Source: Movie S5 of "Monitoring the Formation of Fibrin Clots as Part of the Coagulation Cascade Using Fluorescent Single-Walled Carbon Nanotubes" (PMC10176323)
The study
The authors use near-infrared-fluorescent single-walled carbon nanotubes, coated with DPPE–PEG (a lipid–polymer that binds fibrinogen), as probes in a cell-free clotting reaction. Thrombin is the enzyme that converts fibrinogen to fibrin.

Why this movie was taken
It is one of a series in buffer (PBS) in which fibrinogen or thrombin concentration is varied. A 20 µl drop with 1 mg/l nanotubes and 2 mg/ml fibrinogen sits on a microscope slide without imposed flow; 10 µl thrombin (final 13 µg/ml) is added a few seconds after imaging starts. Single greyscale panel: nanotube emission above 900 nm, excited at 730 nm, 100x objective. Fibrinogen and fibrin are not themselves labelled. Images every 200 ms (150 ms exposure); the printed clock runs from 0.0 to 599.0 s. Scale bar 10 µm.

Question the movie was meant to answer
How do individual nanotubes move before and after thrombin is added, and does their motion change over time at these concentrations?

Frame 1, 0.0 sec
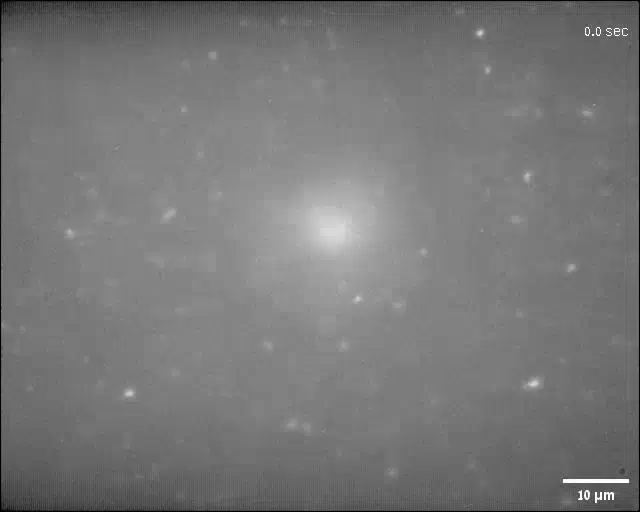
Fibrinogen here is still a soluble precursor: thrombin arrives only a few seconds into the recording, so this frame should show the unclotted drop. Fibrinogen is a rod-like protein about 45 nm long. From other work, thrombin clips small fibrinopeptides from its centre, exposing knobs that fit into holes at the ends of neighbouring molecules. The resulting fibrin monomers stack into half-staggered protofibrils, which bundle and branch into a water-filled gel.

None of that protein is labelled. The DPPE–PEG-coated nanotubes report on it indirectly: each probably carries a fibrinogen layer, so it could be built into growing fibres as well as caged by the mesh. Free nanotubes should jitter and drift out of focus; trapped ones should stay put. With no platelets or flow, the experiment isolates how fast this dose of thrombin changes their mobility.

At present the nanotubes are scattered singly or in small clusters, with no strands or network outlined by them. Some are sharp and others blurred, so they lie at different depths in the liquid. A few look elongated, through movement during the exposure, tube length or bundling. The broad central glow is probably uneven optical background rather than a clot or an aggregate, because companion recordings from other drops show it in the same place. One frame cannot show whether any nanotube is moving freely or already stuck to the glass.

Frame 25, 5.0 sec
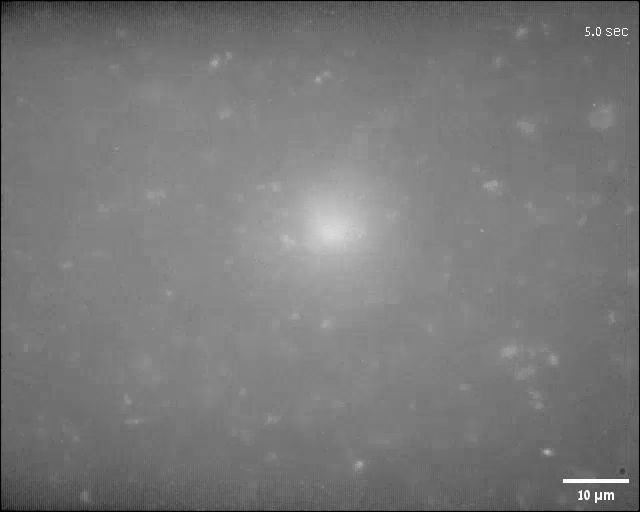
The nanotubes are moving freely, so the drop still behaves as a liquid with no fibrin network able to hold them. None of the bright nanotubes from the start keeps its place, and the pattern is already new from one second to the next. For slender tubes about a micrometre long, diffusion in buffer probably covers several micrometres in five seconds, and a fraction of a second is enough to leave the thin focal plane. Much of the turnover is therefore probably exchange in depth, though slow convection in the drop could add to it.

The loose, blurred group near the lower right is probably a chance gathering or a small out-of-focus aggregate; nothing shows it is held by fibrin. Nothing marks an arrival of thrombin either: there is neither a jolt nor any slowing. A few pinpoint specks that never move are probably camera artefacts, not trapped nanotubes, and the fixed central glow likewise behaves as optical background.

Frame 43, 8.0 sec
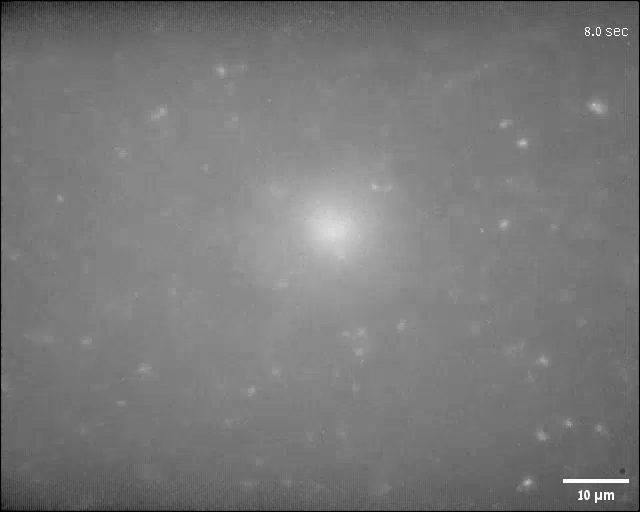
The drop still behaves as a liquid: most nanotubes trade places or leave the focal plane within each second, so no mesh is yet dense or stiff enough to hold them across the field.

One bright nanotube or bundle near the upper right is a possible exception. It is sharp and elongated at 7.0 s, then dimmer and rounder about a micrometre away at 8.0 s, as if it tilted or moved slightly out of focus. A large bundle would diffuse this slowly anyway, so this is not evidence of trapping. A few other nanotubes may have shifted only 1–2 µm in that second, but their identities are uncertain.

Nothing marks the entry of thrombin, so this may simply be the untreated liquid. From known kinetics, fully active enzyme at this dose could cut much of the fibrinogen within seconds once mixed, so after addition, mixing and protofibril assembly would probably be the slower steps. Motion alone cannot exclude early protofibrils too short to hinder the nanotubes.

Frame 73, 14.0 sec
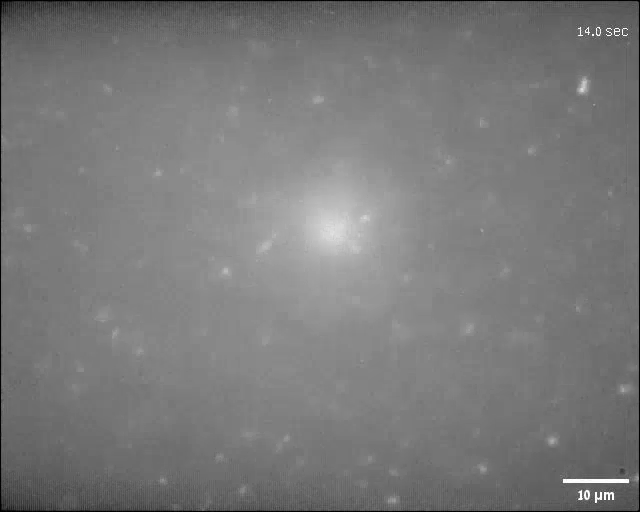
The drop still behaves as a liquid, and the bright upper-right object I flagged as possibly held is not trapped. It is probably one nanotube bundle: its apparent length of 2–3 µm is long for a single tube. Followed as the same particle, it shifts by roughly 0.5–3.5 µm between successive seconds, swells into a dim blur at 12.0 s as it leaves focus, and is sharp again at 13.0 s. It lies nearly sideways at 11.0 s, is tilted at 13.0 s and stands almost upright at 14.0 s. For a rod this long, such turning and wandering is about what thermal motion in watery buffer would give, so no fibrin strand seems to be gripping it yet.

Its smaller neighbours still turn over within a second or two. Nothing yet shows that thrombin has reached this spot. If it had, the fibrin formed would still have to be monomers or protofibrils too short to hinder the tubes.

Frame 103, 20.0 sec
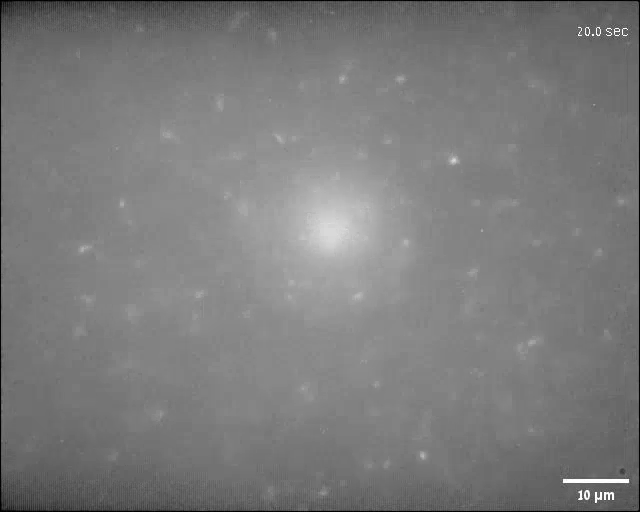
The drop is still a liquid at 20 s: nothing in it can hold even the slowest, largest nanotubes in place. The upper-right bundle dims and blurs from 15 s and is no longer recognisable after 16 s, probably because it has drifted out of the focal plane.

A second bright object, absent at 15 s, is sharp below and to the right of the glow at 16 s. It appears to move about 0.5 µm, then 2 µm, in successive seconds while its focus softens, and is gone at 19 s. Another near the upper right seems to linger within 1–2 µm from 15 to 17 s, but no bright nanotube remains there by 19 s. These pauses look like the slower diffusion of large bundles; a sparse early mesh cannot be excluded.

Dimmer nanotubes still change each second. Mobility reports only strands able to obstruct the tubes, so it cannot by itself say whether thrombin is present; no sign of its addition has appeared so far.

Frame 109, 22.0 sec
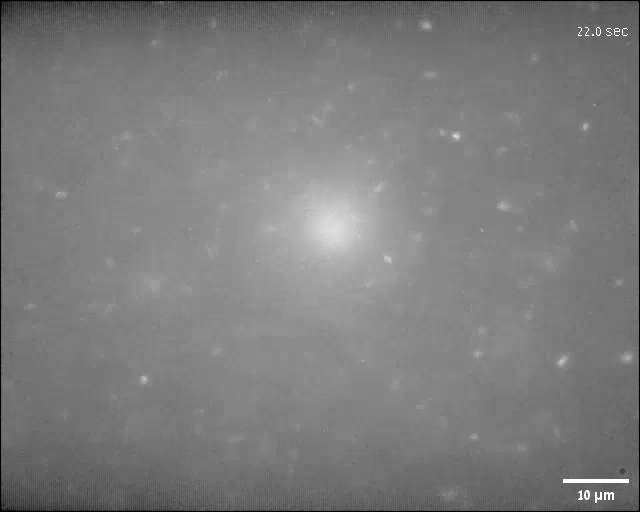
The drop is still liquid at 22 s, with no sign that fibrin has begun to hold the nanotubes: most bright ones change place or leave focus each second, on both sides of the field.

The best candidate to follow is a bright nanotube or bundle up and to the right of the glow. If it is one particle, it moves almost 4 µm by 21 s and about 1.5 µm by 22 s, when a dimmer neighbour appears beside it. A smaller one toward the lower right also shifts about 1.5 µm in the last second. Two short steps are within ordinary diffusive scatter, so they do not show slowing. The plausible matches share no clear direction, which favours thermal motion over bulk flow, though identities are uncertain.

The nanotubes turn over as fast as at the start, so this still looks like the untreated baseline. Persistent confinement of many nanotubes would be the sign of a gel.

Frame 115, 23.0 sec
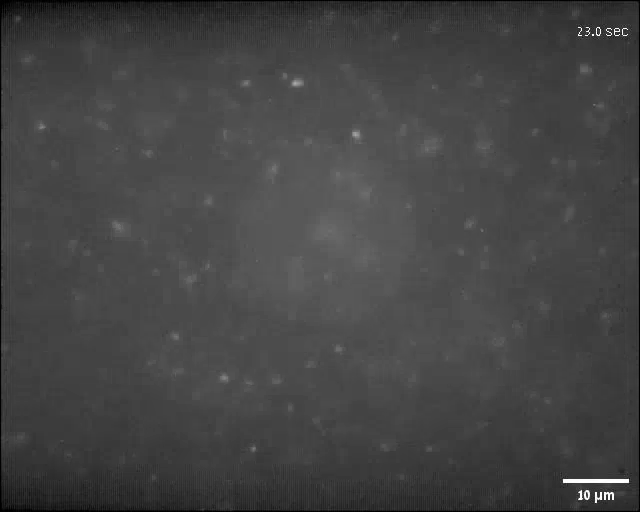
The abrupt loss of background light within this second most likely marks the moment of thrombin addition, so the drop is probably only now becoming a clotting reaction. The haze and central glow fall sharply, to little more than half, while at least as many nanotubes still shine just as brightly, so the nanotubes have not been quenched or lost. Companion recordings of the series show the same fall within a few seconds of this time, including one in which the tubes go on moving freely, so it belongs to the procedure and not to clotting itself. Adding 10 µl would reshape the drop's upper surface and change how stray light reflects into the objective; a planned change in room light or excitation could do the same.

Fibrin does not cause this dimming: a forming gel would scatter more light and hold nanotubes in place. Instead, none of the bright nanotubes can be matched to its position a second ago, as expected if injection stirs the liquid, though diffusion alone gave similar turnover earlier. Mixing and fibrinogen cleavage could now begin, but neither is visible.

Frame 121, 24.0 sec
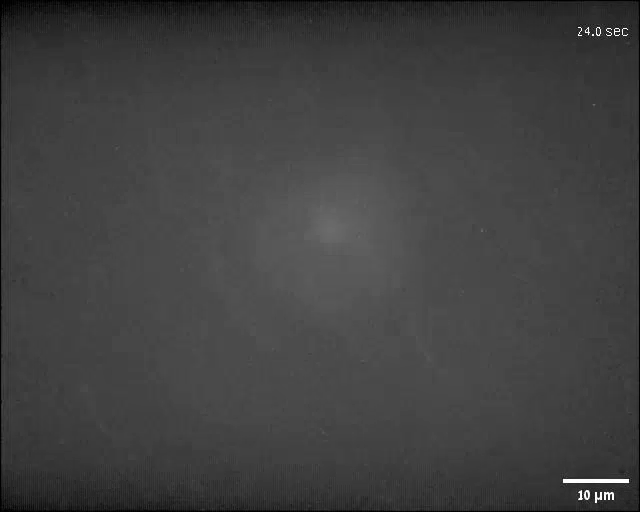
The drop is most likely being stirred hard as thrombin enters: every nanotube that was distinct a second ago has vanished across the whole field. Flow of tens of micrometres per second or more would smear each tube's light over a 150 ms exposure until it sinks into the background. A few very faint slanted streaks right of and below the centre may be such smeared tubes, but they are barely above noise. The push of the pipette could instead have shifted the focal plane off the nanotubes.

Dilution averaged over the drop is too weak, since 10 µl into 20 µl would remove only a third of the tubes, but an unmixed pocket of tube-free thrombin solution over this spot could empty it. Quenching everywhere within a second is unlikely because thrombin must first mix in. A gel would hold tubes, not erase them. The central glow persists, so the camera is still recording background light, though this does not prove that excitation is unchanged.

Nanotubes were still sharp at 23 s, so the dimming came just before the stirring. The lost light has not returned, so there is no sign of a brief pipette shadow. No fibrin formation is visible.

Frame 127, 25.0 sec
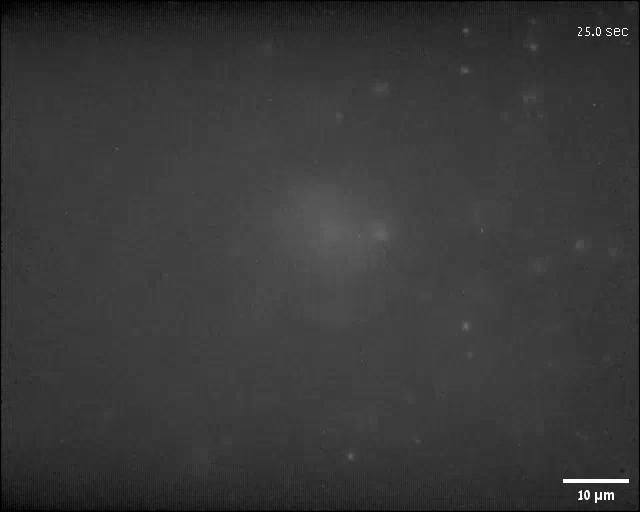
The violent stirring has largely stopped, at least on the right, because about a dozen nanotubes are visible again as compact spots. To stay that compact over the 150 ms exposure, they must be moving no faster than a few micrometres per second. Their return rules out lasting quenching and fits the disturbance being the thrombin addition.

The drop is probably still poorly mixed: nearly all the nanotubes lie right of centre, while the left is almost empty. The injected thrombin carries no nanotubes, so an unmixed pocket of it could cover the left, although a focal plane shifted or tilted by the push could look similar.

Fibrin would form first where the two liquids meet, and at this dose cleavage could take only seconds. The slowing may simply be flow dying away; trapping would need the same nanotubes to hold position in later frames.

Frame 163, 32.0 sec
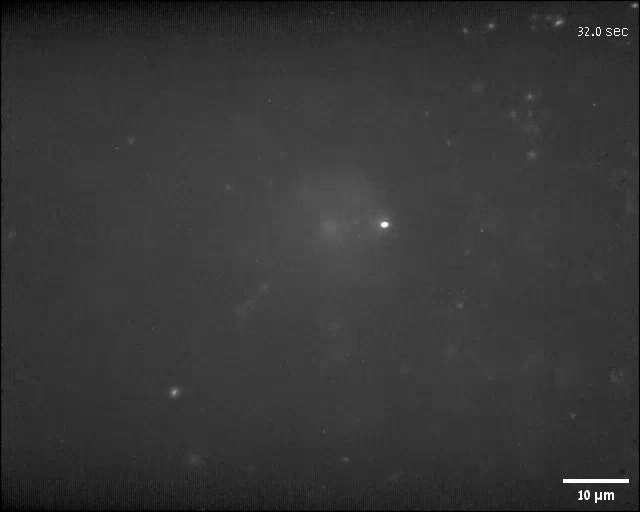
Fibrin has probably begun to gel around the nanotubes, because for the first time many of them hold their places second after second. By 28–32 s about half of the visible nanotubes reappear within half a micrometre of their position a second earlier, against one or two in a hundred before the addition. Stirring and dilution alone do not do this: in a companion recording with the same light drop, the tubes kept moving freely. The brightest nanotube, just right of the glow, is probably a large bundle or aggregate: it is a blur at 25 s, sharp by 27 s, shifts about half a micrometre up to 29 s, then stays within roughly 0.2 µm. Free motion earlier carried even the large bundle I followed farther than that in a second.

Most of a loose upper-right group and several nanotubes near the top also persist for three to four seconds, and the two at lower left stay within about a micrometre. Some held nanotubes are blurred, so they lie at different depths; sticking to the glass alone would not readily explain that. Protofibrils have probably started joining into a mesh, about 4–5 s after the presumed injection.

Trapping is still patchy: nanotubes at the right edge and lower right keep changing. The left remains sparse but is no longer empty, so mixing may have continued until the gel set. At least two upper-right positions match those at 25 s, so some of that earlier slowing may already have been capture.

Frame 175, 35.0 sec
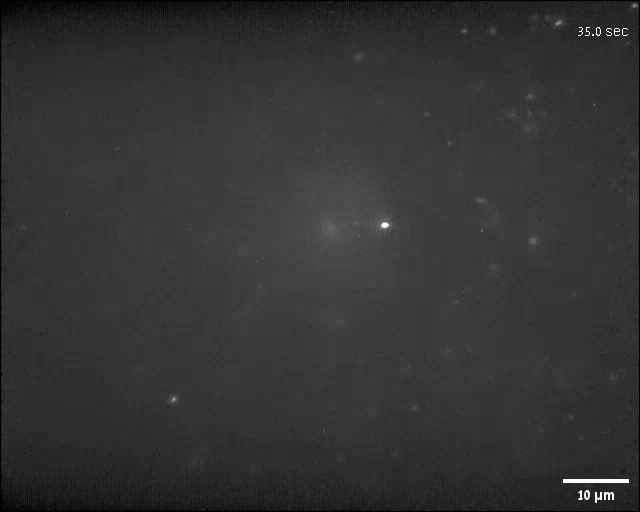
The forming fibrin now seems to hold nanotubes to different degrees: some are nearly fixed, others can still move about a micrometre, and some are free. The bright bundle beside the glow stays within about 0.1 µm over three seconds, and most of the upper-right group keeps its places. The bright lower-left nanotube moves about 1 µm in the first second, then only around half a micrometre per step, partly turning back. That fits a loose cage or flexible tether, though four positions cannot rule out slow diffusion of a large bundle.

One bright member of the upper-right group is gone by 33.0 s, so its pause there was brief. Conversely, a nanotube right of the glow appears by 33.0 s and lingers within about 0.6 µm, possibly a new capture.

Elsewhere nanotubes still change each second. Probably strands are still sparse or soft, with liquid-filled pores wider than the tubes; fibrin-mediated sticking to glass could also explain the most rigid ones.

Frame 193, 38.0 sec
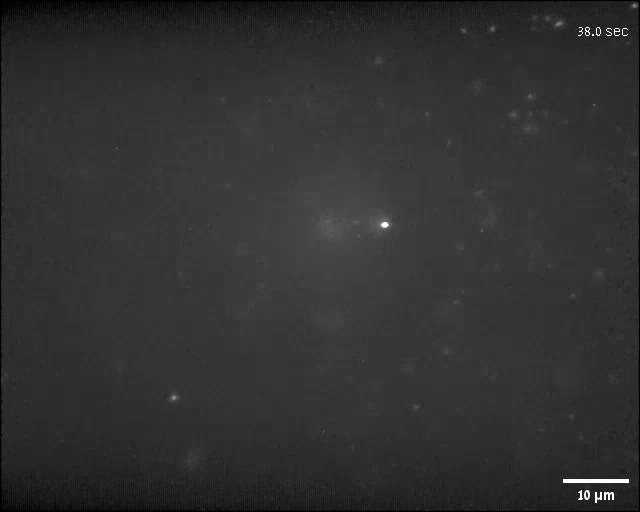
Fibrin, or contacts it makes with the glass, now appears to grip the same nanotubes more lastingly, while other nanotubes still travel through fluid-filled gaps. The bright bundle beside the glow does not measurably move, and the main members of the upper-right group keep their places for all three seconds, some sharp and some blurred. The lower-left nanotube jitters by no more than about half a micrometre and returns near its start. With seven positions now recorded, this favours a tether or a small cage over the slow free diffusion I left open.

The clearest mover is near the top: if one particle, it covers a little over 2 µm from 35 to 37 s and more than 1 µm in the next second, so the liquid there is still open. The nanotube right of the glow jumps just over a micrometre, then stays within about half a micrometre, dimming as if it tilts or shifts in depth: a looser hold. Its neighbour below and to the right lingers nearby until 37 s, then disappears from focus. On the sparse left, one seen at 34 s reappears about 1.5 µm away at 36 s only, still wandering. The mesh is therefore probably still open or patchy, with no visible sign that it has closed across the field.

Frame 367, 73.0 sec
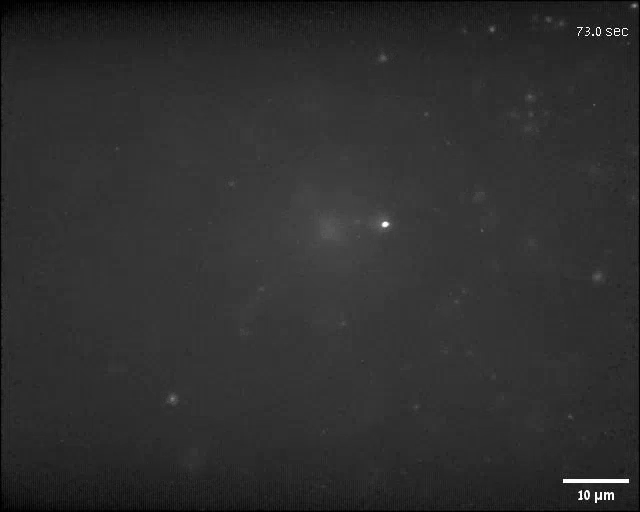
Fibrin now behaves as a gel that holds nanotubes across most of the field, not just in patches: a little over half of those visible at 38 s have one within a micrometre of the same place at 73 s, when chance alone would give about 4%. From second to second, three-quarters or more now stay within half a micrometre, up from about half around 30 s, so the hold has firmed. The bright bundle beside the glow is essentially fixed, and the upper-right group keeps its arrangement. The lower-left nanotube ends about 0.4 µm from its start, and dim ones left of the glow also persist, so the sparse side has gelled too.

Capture is seen directly near the top. The nanotube that was still travelling micrometres per second moves just under a micrometre more by 39 s, about 15 s after the presumed injection, then stops and afterward only wobbles by about 0.2 µm per second. One near the right edge brightens and fades with little sideways movement, as if rocking in depth or tilting. Another, right of the bundle and a little below it, is sharp at 60–63 s and blurred at 58 and 68–73 s, always within about 2 µm, so it may be one tube in a roomy pore. The tubes share no drift, so the gel is neither flowing nor visibly contracting, as expected without platelets.

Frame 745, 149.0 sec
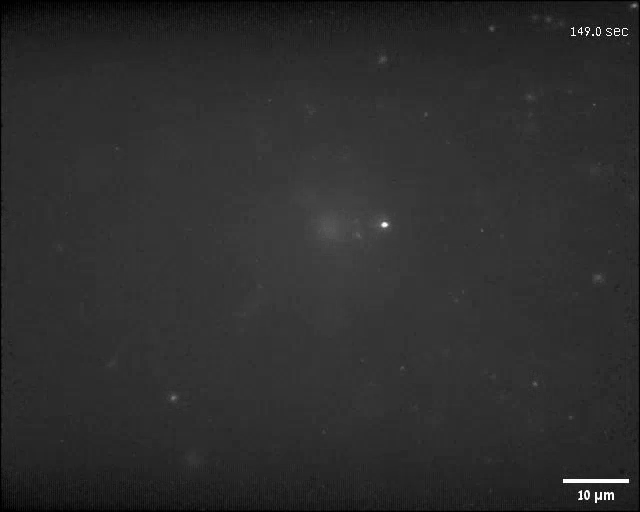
The fibrin gel holds through this interval, and the remaining mobility looks local and small. The bright bundle beside the glow and the top nanotube end within about 0.2 µm of where they were, and the lower-left one about 0.3 µm away, so the network has neither broken nor flowed over 76 seconds.

Capture or rearrangement was still going on just after 73 s. At lower right a nanotube is a faint blur at 81 s, sharp about a micrometre away at 82 s, and by 86 s has settled to within about 0.2 µm of the place it keeps until 149 s. It may have wandered through open pores and stuck to a strand, or already been trapped and shifted into focus. A second one to its left, dim and moving by up to a micrometre at 73 s, sharpens at about 80 s and then stays within about 0.2 µm, as if its cage had tightened. A third, beyond the first, was already held and does not move. The nanotube near the right edge still dims and recovers repeatedly without moving sideways, supporting a hold that allows rocking.

Several members of the upper-right group and the blurred nanotube below it fade or disappear. Slight depth shifts as fibres bundle could explain this; a small focus change is also possible. In other fibrin gels fibres thicken for minutes after gelation, but that is not resolved here.

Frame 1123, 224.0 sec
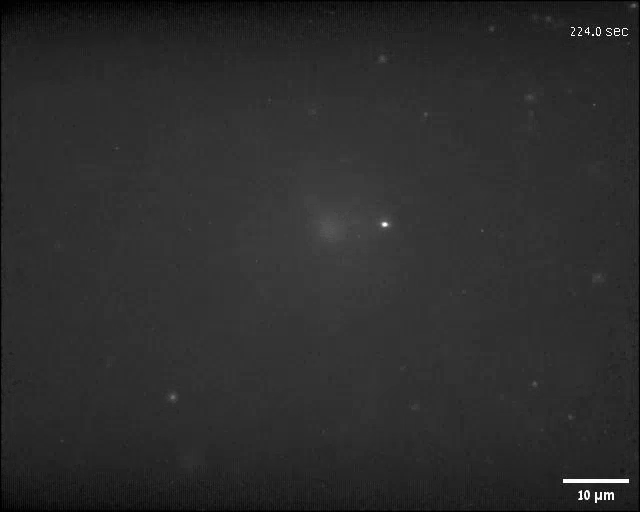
The fibrin gel is in a mechanical steady state: it neither flows, contracts nor loosens over these 75 seconds. The bright bundle, the top nanotube, the lower-left one and the main pair at lower right all finish within about 0.3 µm of their starts, and their spacing is unchanged. Both of that pair, one captured early and one that appeared later, stay put, which suggests lasting capture rather than a brief stop.

Local freedom remains. A faint nanotube above the glow flickers and shifts back and forth by up to roughly half a micrometre around one place, which fits a soft tether or roomy pore. The right-edge nanotube brightens up to 187 s and dims by 199 s without moving sideways, so it is probably still rocking in depth.

Several faint nanotubes, including those beside the glow, fade without visibly travelling; one at lower right drops sharply between about 160 and 174 s but stays faintly visible in place. The bright bundle also loses some of its light. Slight settling of the gel or focus drift could explain this; bleaching is less likely, since nanotube emission is usually very photostable. Continued fibre thickening is possible, but this unlabelled fibrin cannot show it.

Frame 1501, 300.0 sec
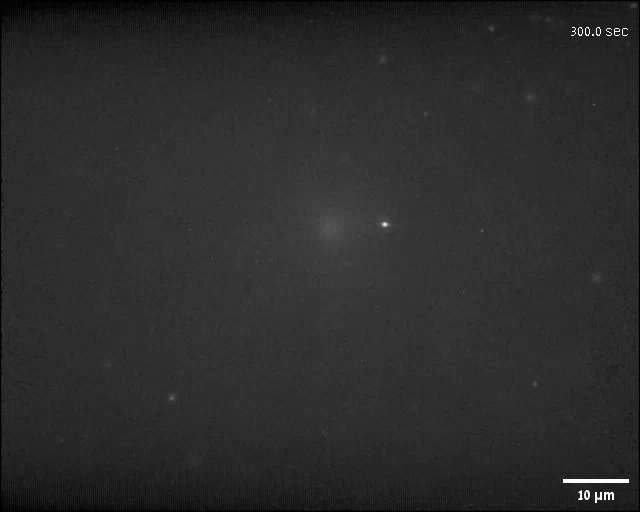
The fibrin gel still holds five minutes into the recording, with no sign of flow, contraction or breakdown. The bright bundle, the top nanotube, the lower-left one and the brighter of the lower-right pair all end within about 0.2 µm of their positions 76 seconds ago. Such stability fits a purified system with no platelets to pull on the fibres and no added enzyme to digest them. It cannot show whether strands are still thickening or becoming cross-linked.

The remaining changes are mainly in brightness. The right-edge nanotube brightens around 250–262 s, then dims again with no more than about 0.2 µm of sideways movement, so it probably still rocks in depth. The fainter lower-right nanotube fades to about a quarter of its brightness without travelling, yet remains faintly detectable in exactly its old place, so it is still held and has only lost light. A slight tilt, a small focus shift or a change in its emission could explain that. A dim one beyond the lower-left nanotube remains near its place, so the sparse side is also still gelled.

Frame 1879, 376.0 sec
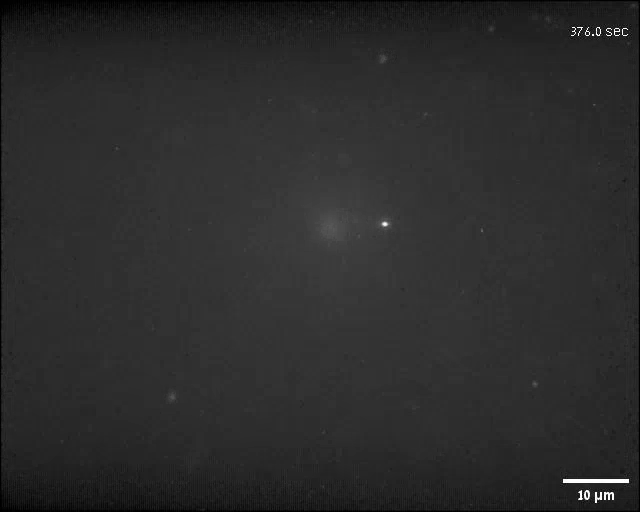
The fibrin gel keeps its hold for another 76 seconds. The bright bundle, the top nanotube, the lower-left one and the brighter of the lower-right pair all stay within about 0.2 µm, so the mesh shows no sideways flow, contraction or breakdown.

Loss of light is more noticeable than motion. The right-edge nanotube fades to near background by 313 s and its rocking no longer brings it back clearly, though a weak trace remains within half a micrometre of its place. The upper-right one and the dim one beyond the lower-left nanotube also fade without visible travel, while the lower-left nanotube ends softer and dimmer. The bundle stays sharp, which argues against a large focus change, but it too gives distinctly less light than in the first minutes after clotting, so part of the loss may be shared by the whole field.

Slow settling of the gel could carry some tubes out of focus, especially if the bundle is anchored to the glass. Thickening fibres could also scatter light from deeper tubes. In other work fibrinogen binding itself dims DPPE–PEG-coated nanotubes by about 80% (PMC4729864), so local protein rearrangement is another possibility. These frames cannot separate them. In a companion recording whose tubes never stopped moving, the number in view also falls over these minutes, so the fading need not come from the gel.

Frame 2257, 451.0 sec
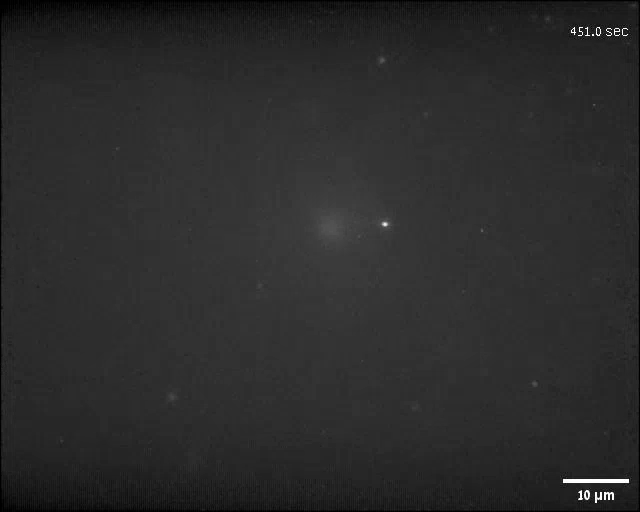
The fibrin gel remains intact and mechanically quiet, holding its long-lived nanotubes for another 75 seconds. The bright bundle, the lower-left nanotube and the brighter lower-right one stay within about 0.2 µm. The top nanotube shifts by about 0.3 µm at most and varies between slightly elongated and compact, as if wobbling or tilting in a loose hold.

A few weak signals come and go in place. A faint nanotube below and to the left of the glow, which has kept that place since the gel first set, was nearly lost at 376 s and is clearer again from about 413 s. It is therefore an old capture that tilts or moves slightly in depth, not a new one. The upper-right nanotube, by contrast, has sunk into the background. A dim blur to the left of the brighter lower-right nanotube is again discernible in its old place, so at least some faded tubes remain trapped. Opposite brightness changes favour local shifts in depth over uniform bleaching as the whole explanation, although the bundle too has lost some of its light.

